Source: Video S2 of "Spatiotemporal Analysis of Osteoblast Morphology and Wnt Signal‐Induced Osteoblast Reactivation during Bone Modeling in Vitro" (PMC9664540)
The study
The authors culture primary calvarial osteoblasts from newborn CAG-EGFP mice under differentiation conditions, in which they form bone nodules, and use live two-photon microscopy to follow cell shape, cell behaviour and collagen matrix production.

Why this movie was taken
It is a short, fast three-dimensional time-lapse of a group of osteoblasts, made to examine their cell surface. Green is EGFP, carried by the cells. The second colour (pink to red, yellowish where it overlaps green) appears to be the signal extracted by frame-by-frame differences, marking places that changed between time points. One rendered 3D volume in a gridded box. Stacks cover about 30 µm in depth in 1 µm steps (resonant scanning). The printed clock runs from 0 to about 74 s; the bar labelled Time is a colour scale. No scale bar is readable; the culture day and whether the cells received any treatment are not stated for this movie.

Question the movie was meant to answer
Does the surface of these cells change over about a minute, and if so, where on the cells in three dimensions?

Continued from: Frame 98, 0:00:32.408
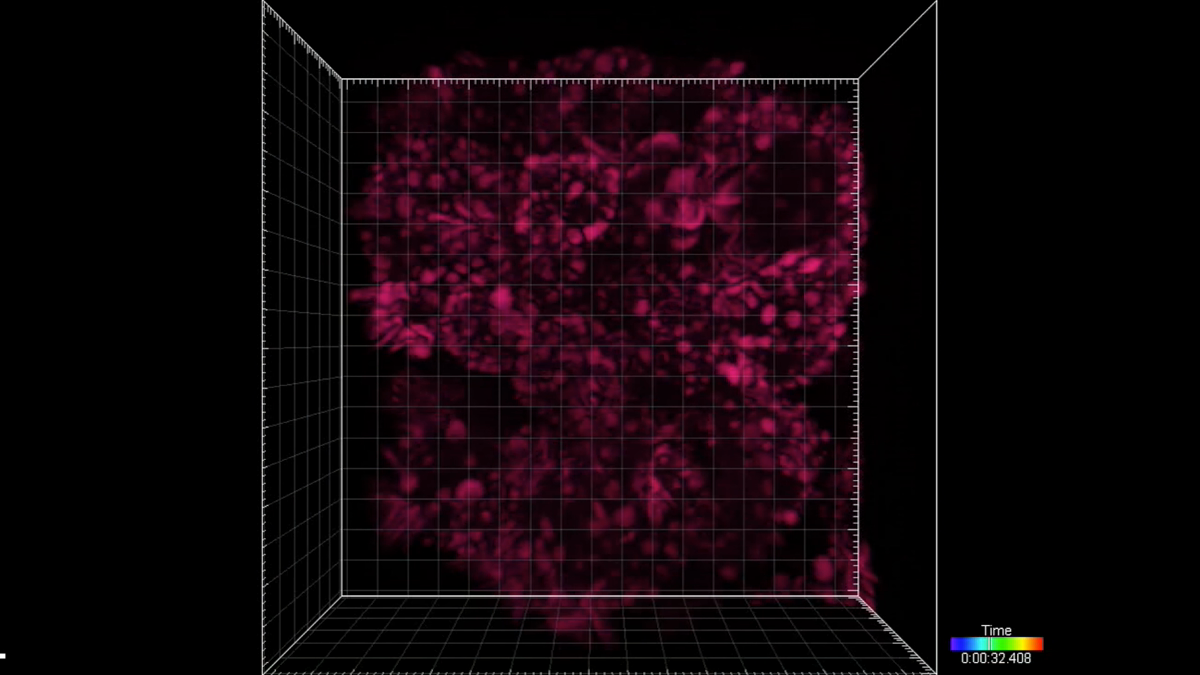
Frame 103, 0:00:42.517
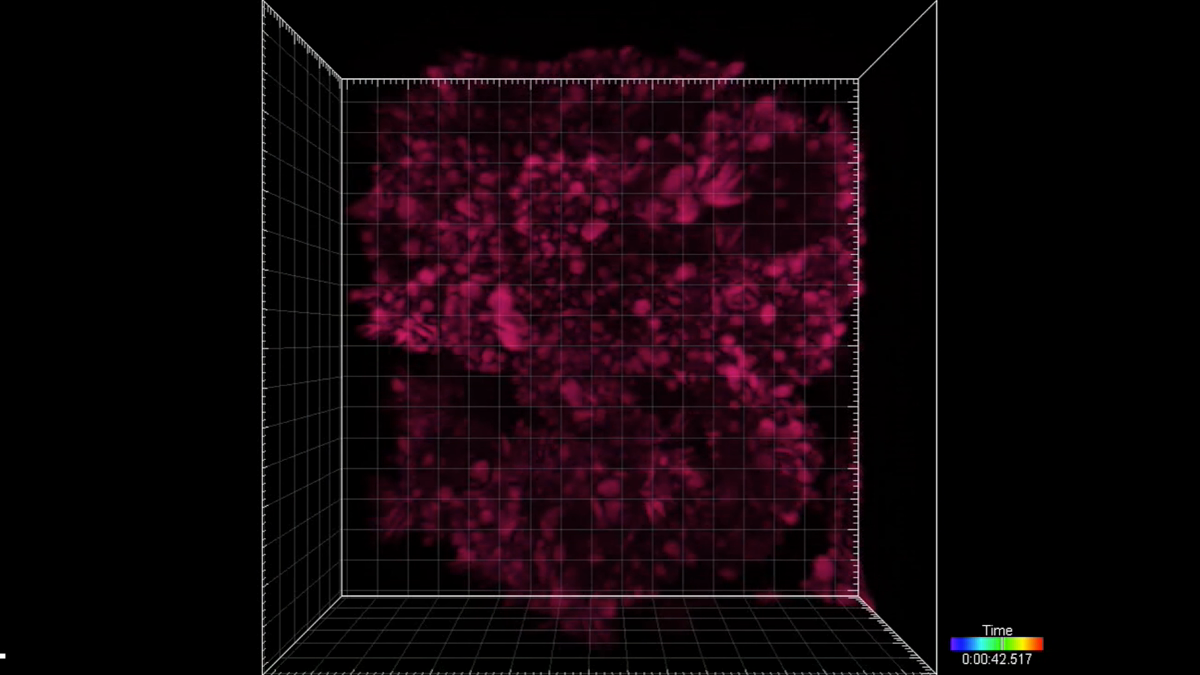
The rounded osteoblast now remodels protrusions across its face as well as around its rim: the change signal's clear ring breaks up into many small spots inside the outline. I would therefore correct my reading of a quiet centre, which held for only one comparison. The new spots are hard to explain as stacked side walls, so its upper or lower face is probably active too. One larger rim spot stays in nearly the same place, fitting a bleb that swells and then retracts, or a site that keeps changing.

Elsewhere, the radiating patch becomes a fan of finger-like streaks beside rounded lobes, probably an actin-supported fold or cluster of projections being rearranged. The outer margin's comb shrinks to a compact cluster, while a cell nearby gains a long, broad patch.

This switch falls between 32.4 and 34.9 seconds, then holds. Several broad faces still stay dark, so activity continues to move among local surface sites while the cell bodies remain in place.

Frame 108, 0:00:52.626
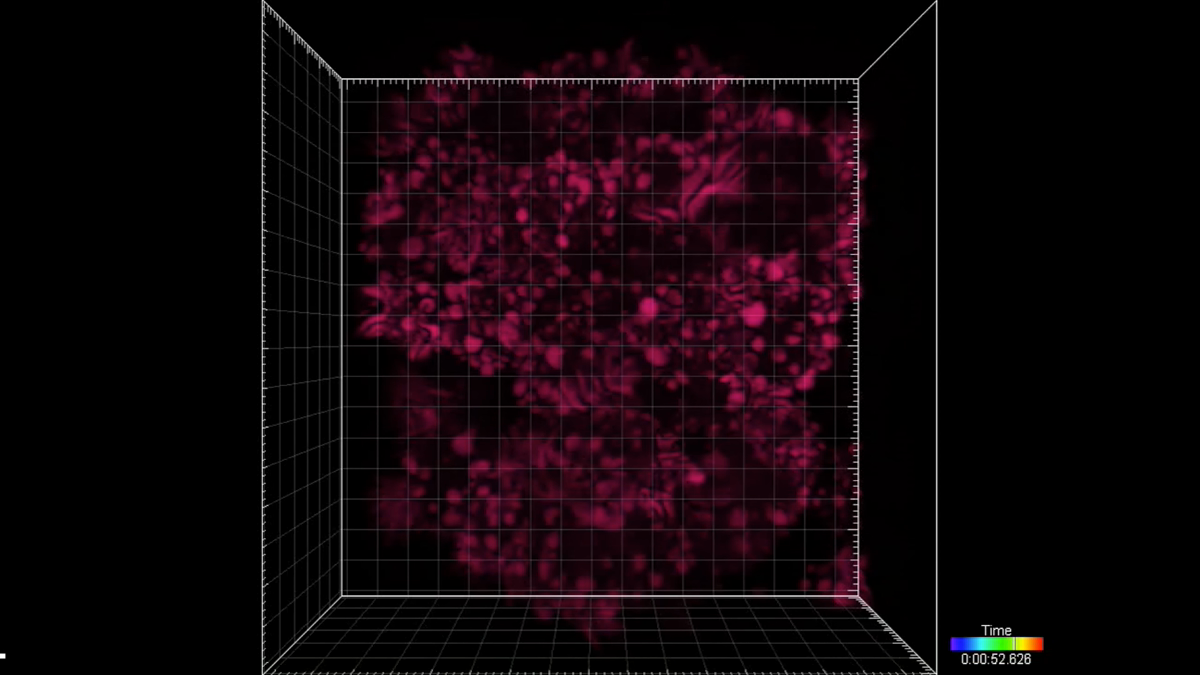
The rounded osteoblast now concentrates its surface change on one side: between 42.5 and 45.0 seconds, the spots across its face and rim give way to a cluster and a short string along its upper margin, leaving much of its lower half quiet. Its larger rim spot has gone after two patterns, supporting a bleb counted once as it swelled and once as it retracted.

The nearby fan becomes oblique, parallel bands, and curved parallel bands appear across another cell. These probably mark actin-supported folds sliding sideways, giving paired bands of gain and loss, or several neighbouring ridges changing together. The long, broad patch on the cell below the rounded cell has faded to a weaker mark. Set against the EGFP volumes, that patch joined two neighbouring events, one knob lost and another swollen beside it, and the second knob has now shrunk in turn.

Two round spots brighten close to earlier, weaker ones, suggesting recurrent activity there. The pattern then holds, and several broad faces remain dark, so stationary bodies still carry shifting local protrusions.

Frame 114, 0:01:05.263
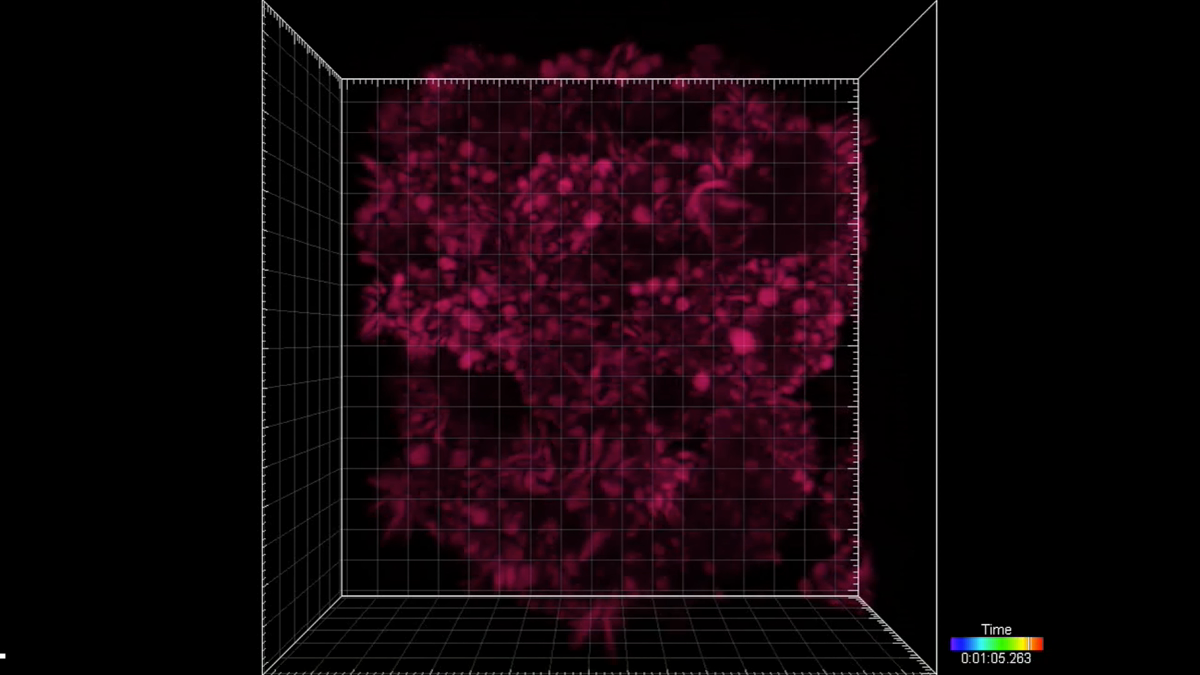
The osteoblasts go through two more rounds of local surface remodelling, with switches at 52.6-55.2 and 62.7-65.3 seconds. Several round spots that first appear in the earlier pattern return in the same place in the later one: the largest, one at the nearby gap edge and one on the rounded cell. This fits blebs swelling and then retracting, although renewed activity at one site would look the same.

The rounded cell's activity spreads from its upper margin across its face and lower half, so the quiet there lasted only one comparison. Beside it, the oblique bands shrink to a small curved patch, then become a bold crescent, suggesting an actin-supported fold repeatedly reshaped at one site. The outer margin first shows a narrow spike, then a splayed spray of finger-like streaks, and the small body regains radiating streaks, probably from spikes growing or retracting.

Faint diffuse signal now covers some formerly dark faces, but could be noise or a brightness shift; nothing shows cell bodies moving.

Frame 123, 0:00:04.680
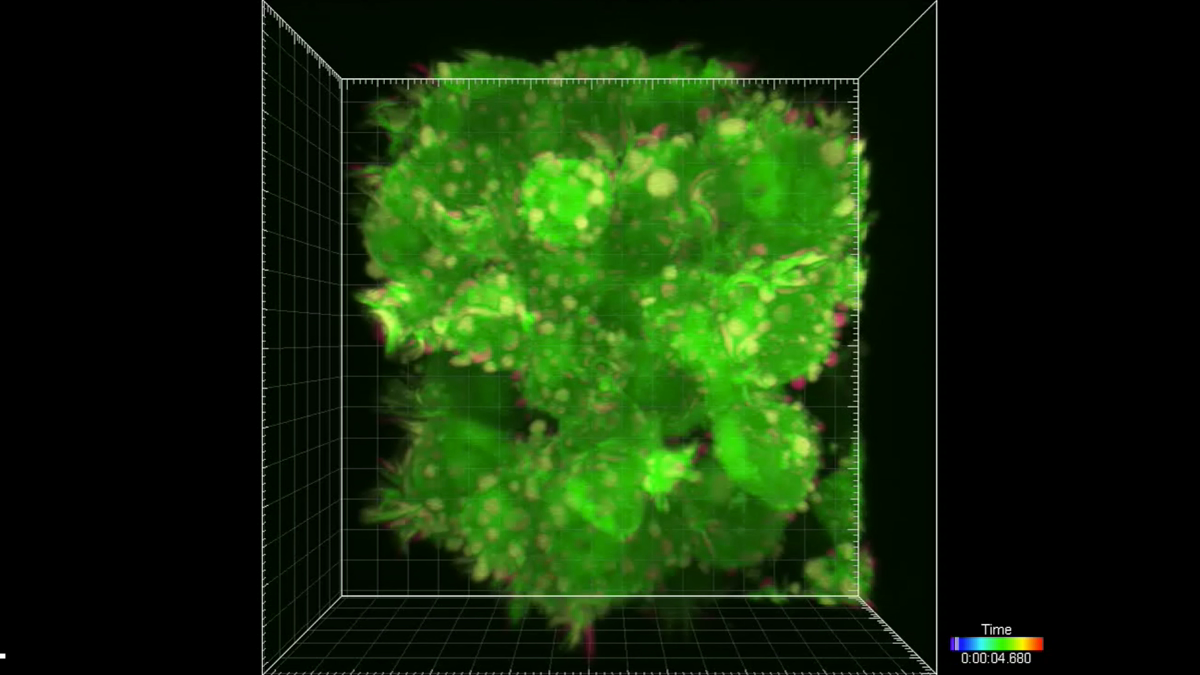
The osteoblasts' surface activity can now be matched to structures, because the change signal, held unchanged to about 75 seconds, gives way to a restarted overlay with EGFP. Much of it sits on rounded knobs and thin folds: knobs around and across the rounded cell, the large knob beside it, a curved fold on the neighbouring surface and ridges on the large bright cell. Broad cell bodies between them are largely unmarked, including an oval, probably a nucleus, so the remodelling is superficial.

Change signal with no EGFP lies just outside the cells, at free edges, in the gap beside the small body and beyond the outer margin. On both earlier passes, each change pattern matched the difference between the current volume and the one before it. These empty, marked places were therefore probably occupied just before, and protrusions have withdrawn from them.

The large knob is filled with EGFP and marked, so it has probably just swollen; it was gone by 13.2 seconds on the first pass, which gives one short rise and fall. The volume before this one is not displayed, so direction is inferred here rather than seen. The overlay holds still to 4.7 seconds.

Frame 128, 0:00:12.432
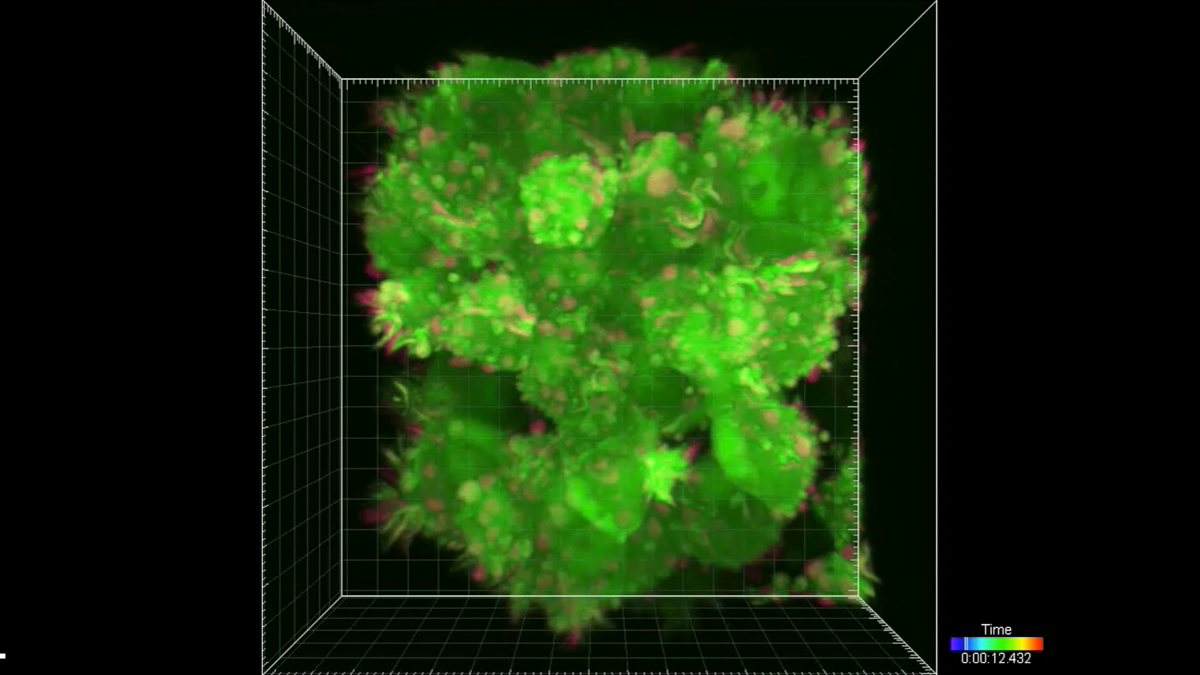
The osteoblasts reshape knobs and folds while their bodies stay put. The large knob beside the rounded cell loses its bright EGFP between 10.5 and 12.4 seconds, and the change mark that remains there records that loss, as the change signal compares each volume with the one before. A bleb drawn back as its cortex re-forms would look like this, though no cortex marker is present.

The rounded cell replaces many coarse rim knobs with finer bumps at the same diameter, fitting local membrane activity rather than rounding up. On the neighbouring surface, the single curved fold becomes several branched crescents, with change-marked arcs just beside the EGFP ridges, where the fold lay before; actin-driven ridges are probably moving or being rebuilt. The small body turns star-shaped.

More marked fingers lacking EGFP now fringe the outer edges, so many thin processes have withdrawn in this interval. The bare mark of a spike at the lower margin disappears without EGFP replacing it, as expected of a process that had already gone.

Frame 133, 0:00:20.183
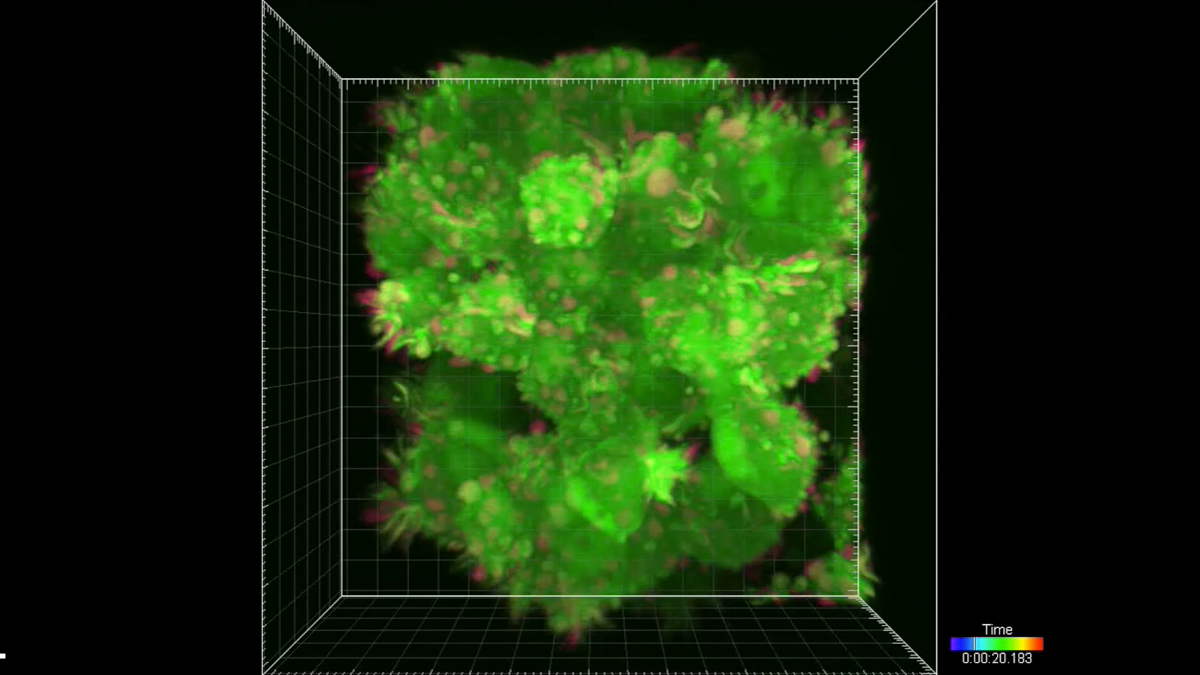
The osteoblasts show no new surface change between 12.4 and 20.2 seconds: every knob, fold and spike, and every change mark, stays where it was. This is one stored volume and one comparison held on display, so it says nothing about whether the membranes paused.

The held view does show what withdrew. The small star-shaped body carries a marked spike just beyond its EGFP-filled points, in the gap where no cytoplasm lies now. A long spike reached into that gap in the previous volume, so the mark is its retraction. A marked spot without EGFP at the edge of the other gap is likewise a place the cell filled before and has left. Such thin spikes can be pulled back by actin disassembly or cortical tension, which EGFP cannot tell apart. The long spikes this body showed in the following volume on the first pass were therefore new growth, not what these marks record.

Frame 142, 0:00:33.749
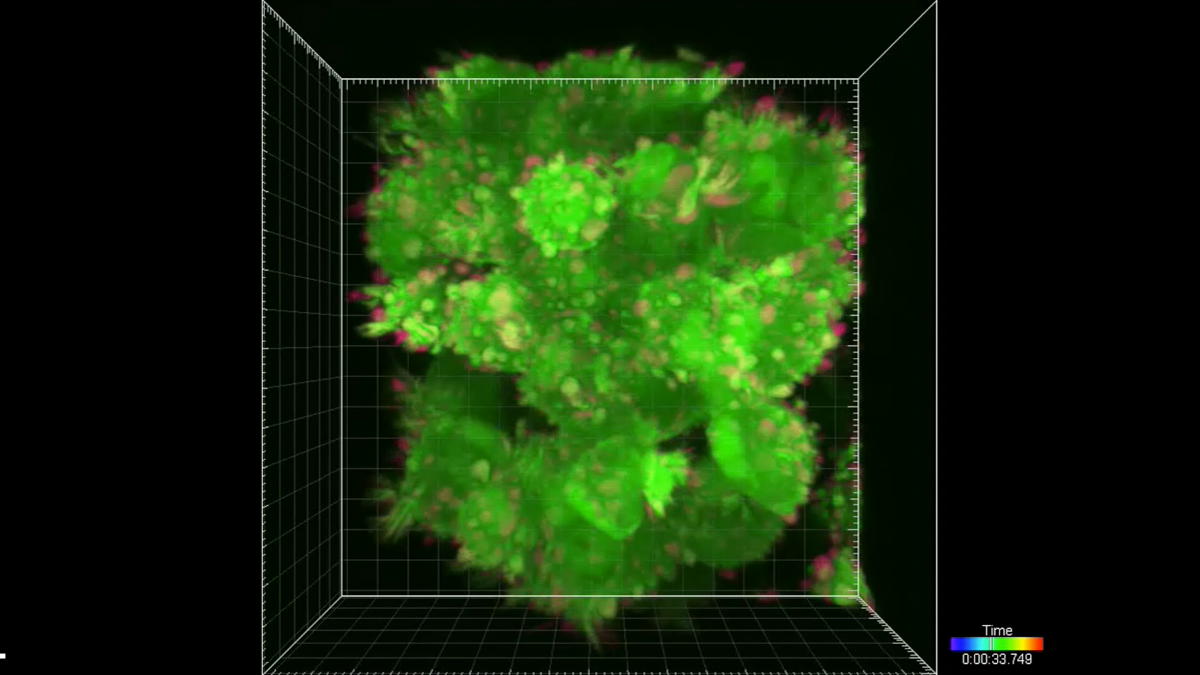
The osteoblasts complete two more rounds of surface remodelling, and marks lacking EGFP again record recent losses. At the switch between 20.2 and 22.1 seconds, no clear EGFP dome fills the large knob's site, nor does EGFP fill the marked spot at the gap edge. A row of EGFP-filled knobs then lines the cleft below the rounded cell; after 31.8 seconds most are gone, with change-marked spots left close to where they stood.

Elsewhere activity runs both ways. On the cell below that cleft, a knob swells in the first round and has sunk back by the second, leaving its mark, while the pleat beside it is replaced by a new knob, probably a bleb or swollen fold. The neighbouring surface's crescents become branching arms, then a splayed fan, with bare arcs where earlier arms lay, probably through actin turnover. The rounded cell's knobs rearrange at nearly constant diameter, and the bodies stay put.

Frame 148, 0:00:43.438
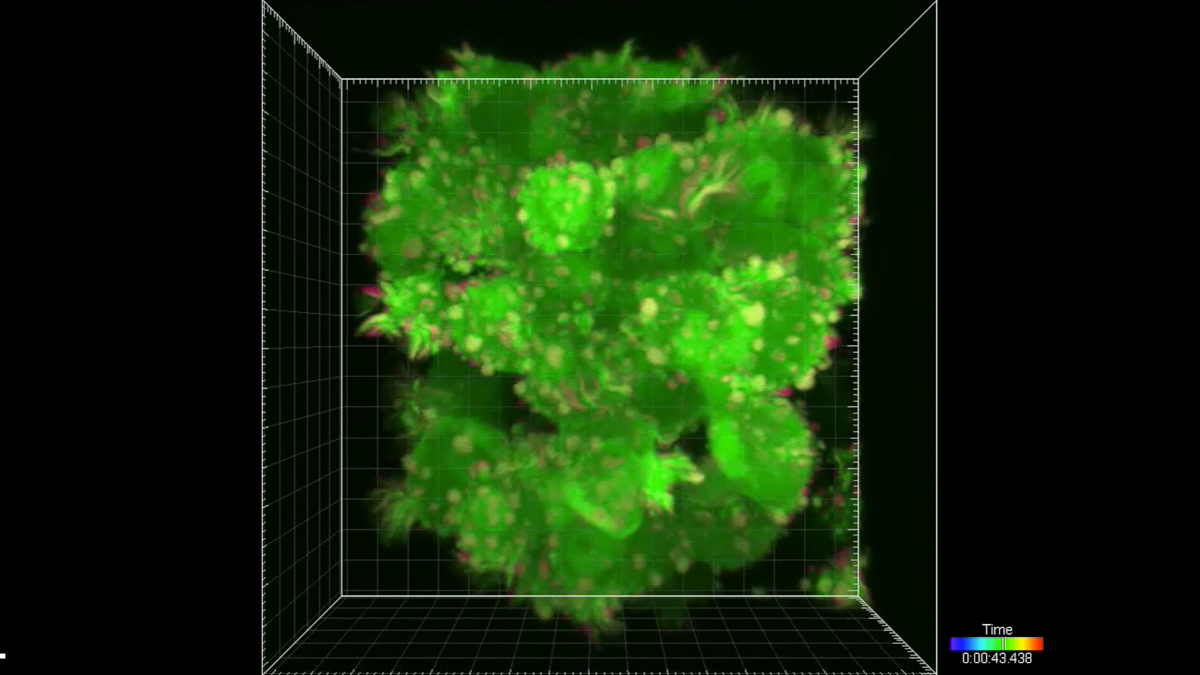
The osteoblasts complete another round of remodelling, with projections now filling many sites that carried little cytoplasm before. After holding to 41.5 seconds, the display switches by 43.4, and change marks shift from mostly bare edges onto EGFP-filled knobs, so swelling is now more evident than withdrawal. On the large bright cell, a new dome swells close beside the place where a knob was lost in the round before, so neighbouring spots on one surface protrude in turn rather than the same knob returning.

Retraction continues alongside: on the cell below the cleft, the knob that had replaced the pleat shrinks away, its neighbour having gone earlier. The neighbouring surface's splayed fan shortens to one oblique, tufted ridge, flanked by streaks of change signal where its arms lay, probably through actin turnover. The small body extends blunt processes into the gap, one ending in a marked knob. The rounded cell's face looks smoother and its rim more beaded, yet its diameter is unchanged, so the activity remains superficial.

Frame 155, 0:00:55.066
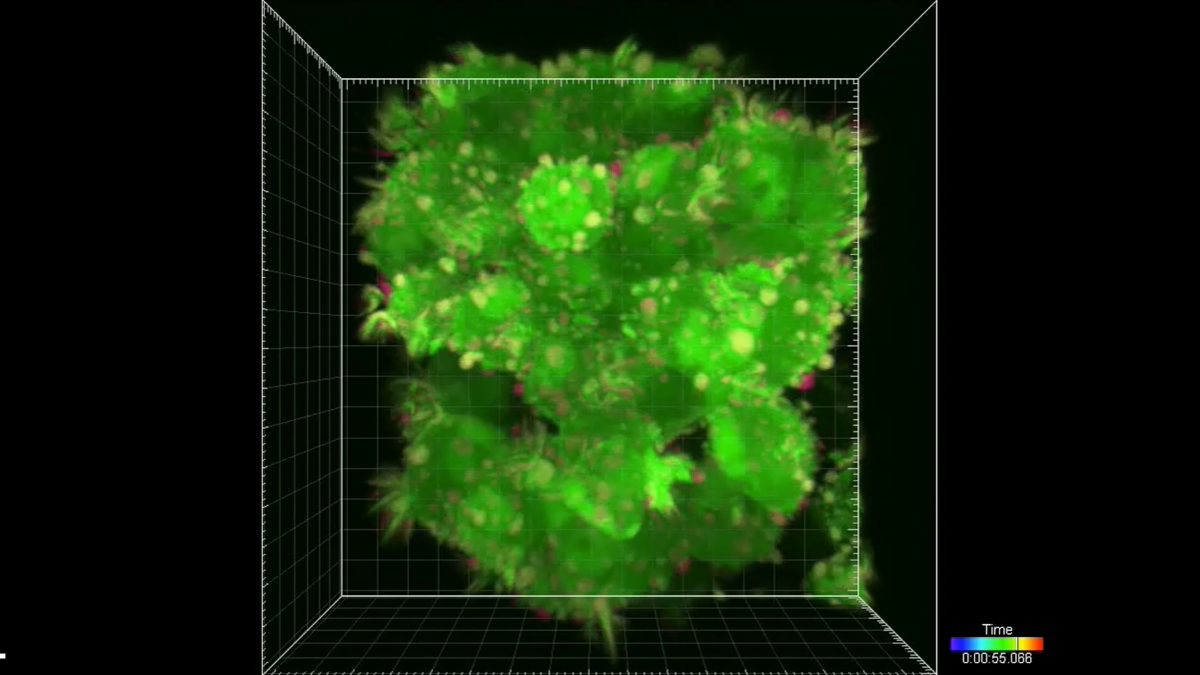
The osteoblasts complete another round of remodelling after holding to 53.1 seconds, and several knobs retract while new ones swell. Four EGFP-filled structures are now change-marked spots with little or no EGFP in nearly the same place: a knob beside the rounded cell, one on the upper edge of its neighbour, one at the lower edge of the large bright cell, and the marked tip of the small body's process. Bare marks are thus recent losses, and marks on newly filled knobs recent gains.

The rounded cell trades its close-set beads for fewer, distinct knobs, including a large one on its lower side, at unchanged diameter. A larger dome appears on the large bright cell near one that has gone, probably a new bleb. The neighbouring surface's oblique ridge grows into a larger, branched fold, probably through actin turnover, and EGFP-filled folds now bridge much of the cleft below the rounded cell. The cell bodies stay put.

